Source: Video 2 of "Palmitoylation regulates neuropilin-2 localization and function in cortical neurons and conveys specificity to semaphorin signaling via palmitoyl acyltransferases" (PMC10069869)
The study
The authors ask whether Nrp2, a receptor for the secreted cue Sema3F, carries the lipid palmitate on its cysteines, and whether those cysteines matter for where Nrp2 sits, how it moves and what it does to dendritic spines. They compare wild-type Nrp2 with cysteine-to-serine mutants.

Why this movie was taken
It is the wild-type Nrp2 example in a photobleaching (FRAP) experiment; a companion movie shows a mutant lacking three transmembrane/juxtamembrane cysteines. A live cultured cortical neuron (from E14.5 wild-type mouse embryos, about 10 days in vitro) expresses Nrp2 tagged with pHluorin (green), a pH-sensitive GFP that is bright at the cell surface and dark in acidic vesicles. A region containing the main dendritic process is bleached. Confocal, 63x, 37°C. Stated protocol: one image every 30 s, five before bleaching (2.5 min) and 31 after (15.5 min). One panel; no clock or scale bar visible in the frames supplied. How playback frames map to acquired images is unsure.

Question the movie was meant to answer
How does surface-tagged wild-type Nrp2 signal behave in and around the bleached region over time?

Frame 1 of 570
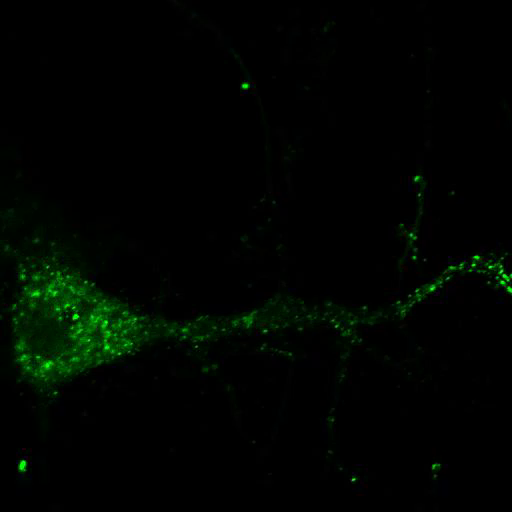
This cortical neuron displays Nrp2, the Sema3F receptor, on its plasma membrane. In other work, Nrp2 signals with plexin-A3 to prune spines, mainly on the proximal apical dendrites of deep-layer pyramidal neurons, so where the receptor sits and how freely it moves should shape where the cue acts. Palmitate on its cysteines could hold it in particular membrane patches.

The receptor is not spread evenly. In the soma, Nrp2-pHluorin forms many small clusters over a weaker diffuse pool, surrounding a dim oval that is probably the nucleus. Clusters continue along the thick main dendrite, sparser in its first stretch and brighter and denser farther out, and dot some thin side processes. Because acidic vesicles are dark, most puncta probably are surface clusters, though near-neutral compartments such as the ER could add somatic signal, and optical sectioning may dim parts of the dendrite.

Bleaching will silence the fluorescent receptors in a stretch of dendrite without removing them. Signal can then return only if unbleached Nrp2 diffuses in along the membrane, arrives by transport, or is inserted by exocytosis; receptors held in stable clusters would leave the region dark. No sharply bounded dark zone is evident yet, so this is probably the pre-bleach state.

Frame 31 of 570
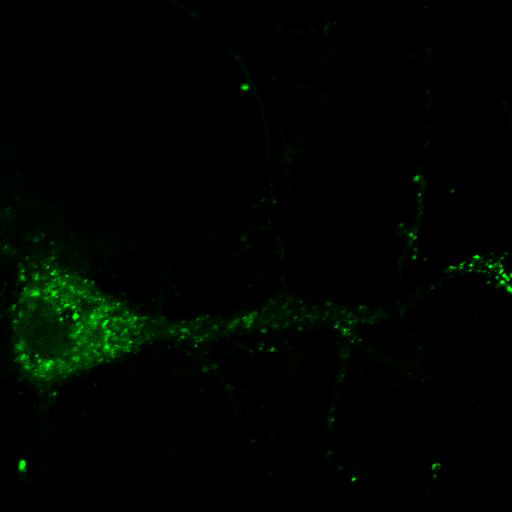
Laser bleaching has now silenced most of the Nrp2-pHluorin in one stretch of the main dendrite, between the branch point and the distal cluster-rich segment. The dense clusters there vanish in a single step while those on either side stay bright, and a nearby thin process keeps its puncta. Such an abrupt, confined loss fits destroyed fluorophores, not endocytosis or movement of the receptor; the Nrp2 is presumably still there, just dark.

Before the bleach, most of the dendrite's clusters held their positions, which suggests they are anchored or slowly moving, although individual receptors could still exchange through them unseen. Not all are static: puncta in a thin process beneath the proximal dendrite rearranged from a row into fewer spots.

Both borders are still fairly sharp. About one-seventh of the earlier signal remains inside, as a dim strand with a few faint spots; most of it is probably receptor the laser left unbleached, with perhaps some very early arrivals. This residue is the baseline for judging recovery.

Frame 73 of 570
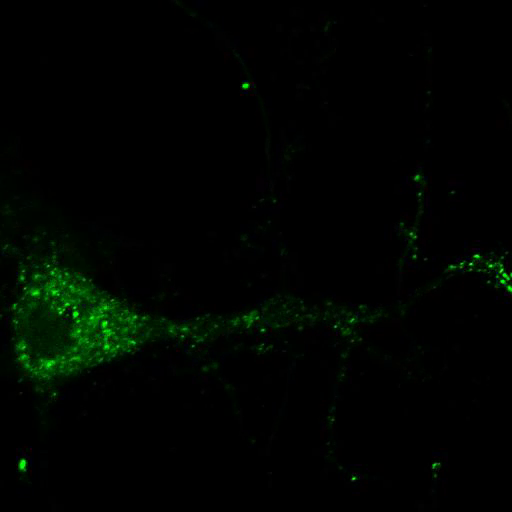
Labelled Nrp2 returns very little to the bleached stretch of dendrite at first. A faint, continuous film joins the branch point to the distal cluster-rich segment, but most of it was already there as the dim residue just after the bleach; the gain since then is only about 2% of the signal that was lost. So small a smooth gain fits a few mobile surface receptors diffusing in. Scattered exocytosis could add to it, and a slight focus change could produce something similar.

The dense clusters have not reformed, and those just beyond the distal border keep their places and nearly all their brightness. This suggests two pools: a small mobile one and a clustered one that exchanges slowly, perhaps because palmitate or binding partners hold it.

In the soma, most larger clusters keep their positions while finer puncta jostle, probably local membrane or vesicle movement. Puncta in the thin process beneath the proximal dendrite rearrange again, so that compartment remains more dynamic.

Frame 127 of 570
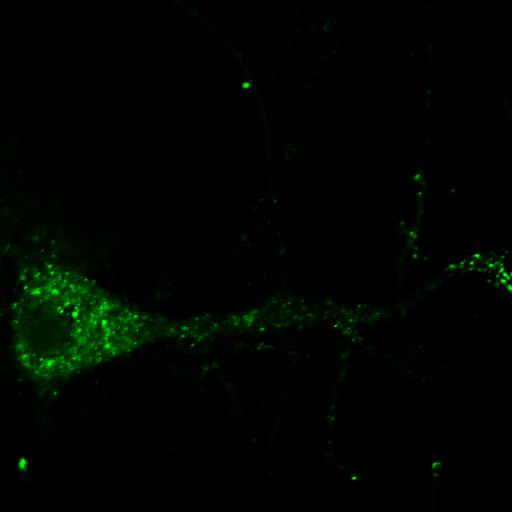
Recovery in the bleached dendrite is slow: the film of Nrp2-pHluorin persists and perhaps becomes slightly more continuous toward the distal border, but the change is barely larger than flicker. The dense clusters still have not returned, and no bright packet is seen crossing the gap or lighting up within it, so neither transport of a large cluster nor a major burst of exocytosis is evident; small insertions could go unseen.

Just beyond the distal border, the unbleached clusters hold their positions and brightness. A bright reservoir so close to the gap, yet not visibly refilling it, strengthens the view that most receptors there are held in place, with only a minor mobile pool free to diffuse. Anchoring could involve palmitate-dependent membrane patches or binding partners, which wild-type behaviour alone cannot separate.

The soma's larger clusters also stay put while fine puncta shift around them, and puncta under the proximal dendrite again rearrange, so the neuron continues local membrane traffic while its main clusters remain stable.

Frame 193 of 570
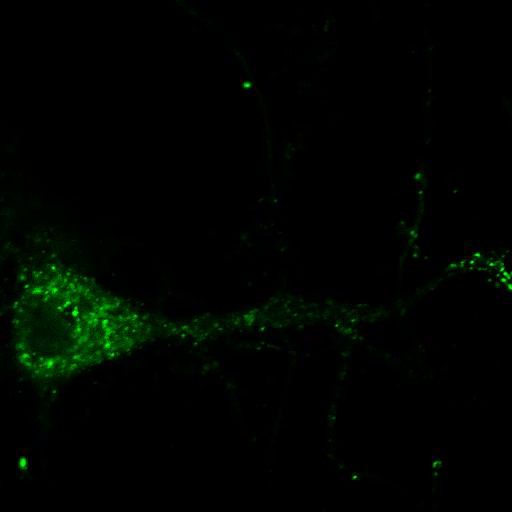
The bleached dendrite remains in its slow phase of recovery: the faint Nrp2-pHluorin film still links both unbleached sides and looks at most slightly stronger, while the dense clusters have not reformed. The unbleached clusters beyond the distal border keep their places but are now about a seventh dimmer than at the start, although the soma as a whole is not. Imaging bleaching or a slow focus change may therefore hide a little recovery, but this loss is too small to explain a gap still at about one-sixth of its original signal. The gap more likely persists because few labelled receptors enter and settle there.

In the soma, the row of large clusters beside the probable nucleus holds its arrangement while smaller puncta between them shift and blur into the diffuse pool. This fits stable membrane patches amid more mobile receptors or vesicles, although a slight focus change could also soften the fine puncta. Beneath the proximal dendrite, the thin process shows as a more continuous line with fewer distinct puncta, either because receptor has spread along its membrane or because the process has moved into focus.

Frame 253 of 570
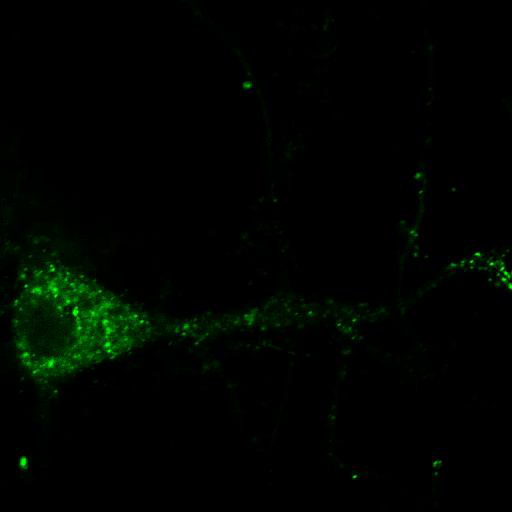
The bleached dendrite gains no clear Nrp2-pHluorin over this interval. The faint film still joins the branch point to the distal segment, with perhaps a few tiny specks along it, but the dense clusters have not reformed. The small mobile pool has probably done most of its visible refilling, while clustered receptors exchange too slowly to replace their dark neighbours. The bright clusters beyond the distal border hold their places and do not visibly spread into the gap.

In the soma, the row of large clusters beside the probable nucleus persists while fine puncta reshuffle, and small puncta also shift in the unbleached proximal dendrite. Local receptor or vesicle movement therefore continues without producing net long-range delivery that can be seen. The thin process beneath that dendrite is fainter and patchier again, so its earlier continuous line was more likely a change in focus or a passing redistribution than lasting spread of receptor.

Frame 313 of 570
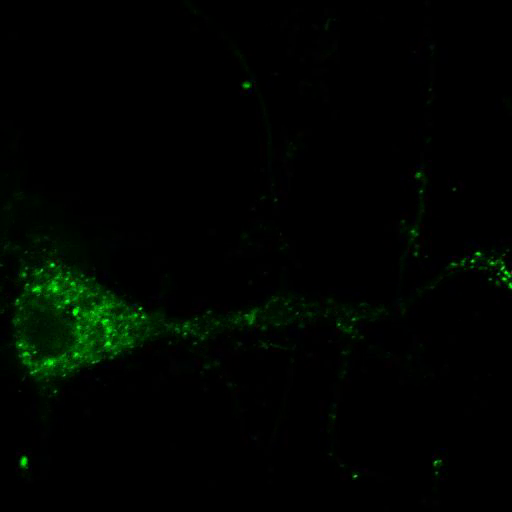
The bleached dendrite stays on its plateau: the faint Nrp2-pHluorin film still bridges the branch point and the distal segment without clearly brightening, and the dense clusters remain absent. The unbleached clusters just beyond the distal border keep their arrangement, so the clustered receptor pool still exchanges too slowly to refill its dark neighbours.

The livelier activity is in the soma. A few small bright puncta build up along its margin near the base of the main dendrite, becoming distinct late in the interval and persisting in the last views. They could be receptor newly exposed by exocytosis, existing surface receptor gathering into clusters, or puncta moving into the optical section; the coarse sampling cannot separate these. Puncta at the start of the dendrite also rearrange and dim, but none can be followed out to the bleached stretch. The large clusters beside the probable nucleus stay in place, so the soma reshuffles receptor locally without visibly supplying the distant gap.

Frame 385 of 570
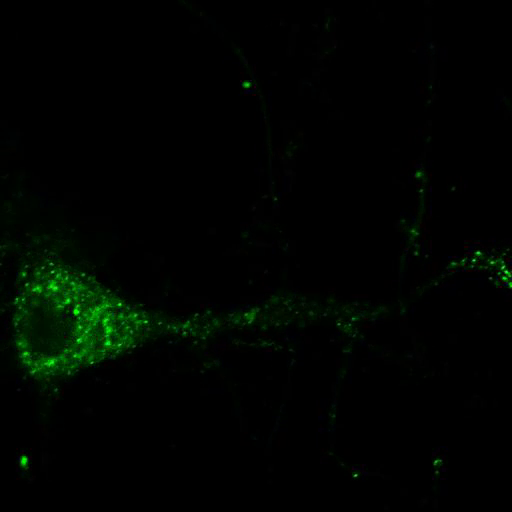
The bleached dendrite stays on its plateau: the faint Nrp2-pHluorin film still runs from the branch point to the distal segment with no gain beyond flicker, and no dense clusters have reformed. Bright clusters just past the distal border keep their arrangement, so the clustered pool still shows little exchange with the gap, although by now they have dimmed by about a quarter.

The soma continues to reshuffle receptor. The bright puncta that gathered at its margin near the dendrite base do not last as a group and were probably passing vesicles or mobile surface patches. One punctum closer to the dendrite behaves differently: it appears at the soma's tip in the first half of the interval and then stays in nearly the same place, weaker by the end, so it may be a docked vesicle or a new surface cluster. None can be followed into the dendrite. The diffuse somatic signal looks more streaked around the probable nucleus by the end, perhaps because some tagged Nrp2 lies in near-neutral ER, or because the focal plane shifted slightly. The large clusters beside the nucleus remain. Beneath the proximal dendrite, the thin process again redistributes its puncta, into a longer row.

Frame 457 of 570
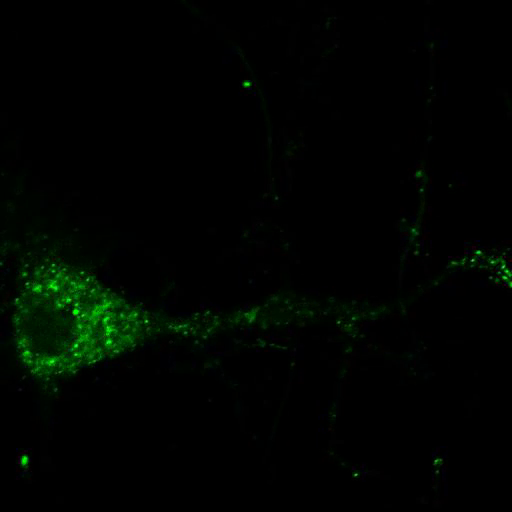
The neuron keeps its mobile and clustered Nrp2 pools separate: the bleached dendrite gains nothing beyond flicker, with the faint Nrp2-pHluorin film still bridging it and no dense clusters back. A long bleached stretch would slow refilling even for freely diffusing receptors, so the weak recovery alone does not prove anchoring. Freely diffusing receptors should, however, refill the ends first and blur the borders. The distal clusters instead still stop abruptly at the edge of the gap, which favours receptors being held in place.

Closer to the soma, puncta at the start of the main dendrite regroup repeatedly, from scattered spots to short stacks and then a row, with no clear net advance outward. This is probably short-range shuttling of vesicles or surface patches, although sampling is too coarse to track individual puncta. The large clusters beside the probable nucleus persist, and the streaked somatic signal shows no further trend. Beneath the dendrite, the thin process's puncta merge into a shorter line.

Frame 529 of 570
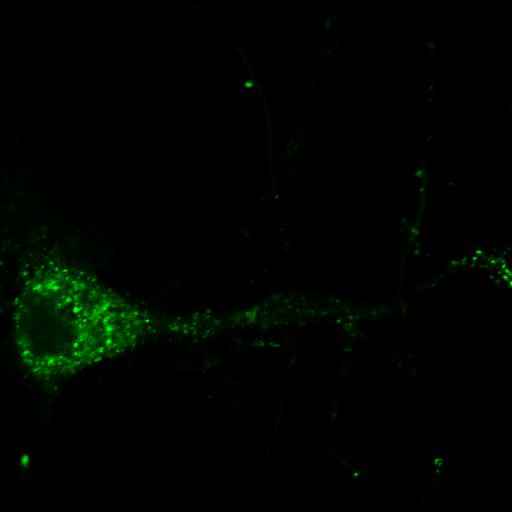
The neuron nears the end of the recording with its bleached dendrite still unrefilled. The Nrp2-pHluorin film toward the distal segment is unchanged beyond flicker, close to its level just after the bleach, and no dense clusters have returned. The unbleached distal clusters and the large clusters beside the probable nucleus keep their arrangement, as expected if their receptors are held in place. The distal ones have, however, lost about a third of their starting brightness, and the thin side processes even more, while the soma as a whole has not dimmed. Imaging bleaching, perhaps offset in the soma by fresh receptor, or a slow focus change could cause this. A film that stays level beside dimming neighbours may therefore conceal a small, slow arrival of labelled receptor.

Local traffic continues where the soma meets the main dendrite. The bright punctum at the somatic tip persists with varying brightness, while puncta just beyond regroup and leave a sparser stretch between. It does not move out along the dendrite.

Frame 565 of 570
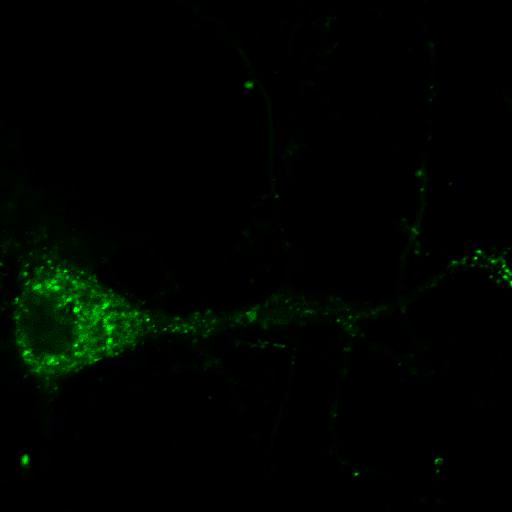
The neuron ends the recording with the bleached dendrite largely unrefilled, consistent with most of its surface Nrp2 being held in clusters that exchange slowly. The faint Nrp2-pHluorin film still runs as a continuous strand to the distal segment, at about one-seventh of the original signal. The dense clusters have still not reformed, while the unbleached ones past the distal border keep their arrangement, at about two-thirds of their starting brightness. Judged against those dimming neighbours, the gap may have regained up to about a tenth of what it lost; judged against the steady soma, it has regained almost nothing.

At the soma's tip, the bright punctum stays put throughout, making a brief fusion flash less likely than a docked vesicle or surface cluster. Just beyond it, puncta spread into the formerly sparse stretch by the end, probably by short-range shuttling, with no sign of delivery to the gap. The large clusters beside the probable nucleus persist.

Wild-type behaviour alone cannot show whether palmitate does the holding; that needs the cysteine mutant and measured recovery curves.

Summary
Nrp2 sits on this neuron's surface as clusters over a weaker diffuse pool, dense in the soma and distal dendrite and sparser in the proximal dendrite (frame 1). At frame 31, bleaching darkens a stretch between the branch point and the distal clusters to about 13–16% of its earlier signal, presumably leaving the receptors in place. The faint film seen there is mostly this residue: it rises by only about 2–4% of the lost signal, peaking by roughly frame 190, then slips back near its post-bleach level by frame 565. The dense clusters never reform. Clusters just past the distal border keep their places but dim by about a third, thin side processes dim more, and the soma as a whole does not dim. Finer puncta at the dendrite base and in a thin process beneath it keep regrouping. The simplest model is two pools: a minor mobile one and a major one held in slowly exchanging clusters. The file holds 95 distinct images, each repeated for six playback frames: five before the bleach, as stated, but 90 after it instead of 31. The time scale is therefore uncertain; 30 s intervals would give about 45 min after bleaching.

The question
Wild-type Nrp2 barely returns to the bleached dendrite: a faint residual film, a very small early gain, then no further rise and no dense clusters, while the distal clusters remain next to the gap. Frame 1 shows the stretch before bleaching, frame 31 just after, frame 73 the small early gain, and frames 127, 253, 457 and 565 the plateau. The movie answers the question clearly for the visible pattern but only partly for mechanism. The recovered fraction depends on the reference: about 2% at the end uncorrected or against the steady soma, but up to about 10% against the dimming distal dendrite. Imaging bleaching and focus cannot be separated, nor can diffusion, transport and insertion. In the companion mutant movie the bleached branches regain more early on (roughly 5–11% of the lost signal uncorrected), but with one cell each, different shapes and noisy focus this is only suggestive about the cysteines.

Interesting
1. The distal clusters stop abruptly at the gap and barely spread, even at frame 565. They could be scaffolded or endocytic sites that retain receptor. I am fairly confident of their positional stability, not of its cause, and their slow dimming leaves exchange within them open. Single-particle tracking, bleaching single clusters, and co-labelling for scaffolds, clathrin or synaptic markers would test this.

2. The thin process beneath the proximal dendrite repeatedly rearranges its puncta (frames 1, 127, 253, 457, 565), unlike the distal clusters. Receptor mobility may differ between compartments, but focus changes and the process's unknown identity leave me moderately unsure. Faster z-stacks with dendrite and axon markers would help.

3. Puncta at the dendrite base regroup without visible net outward movement (frames 457 and 565), while one at the soma's tip stays put from about frame 342 to the end. They could be surface patches or near-neutral vesicles, shuttling locally or docked; confidence is low because sampling is coarse. Brief acid and ammonium washes would separate surface from internal receptor, and faster imaging with microtubule disruption would test transport.

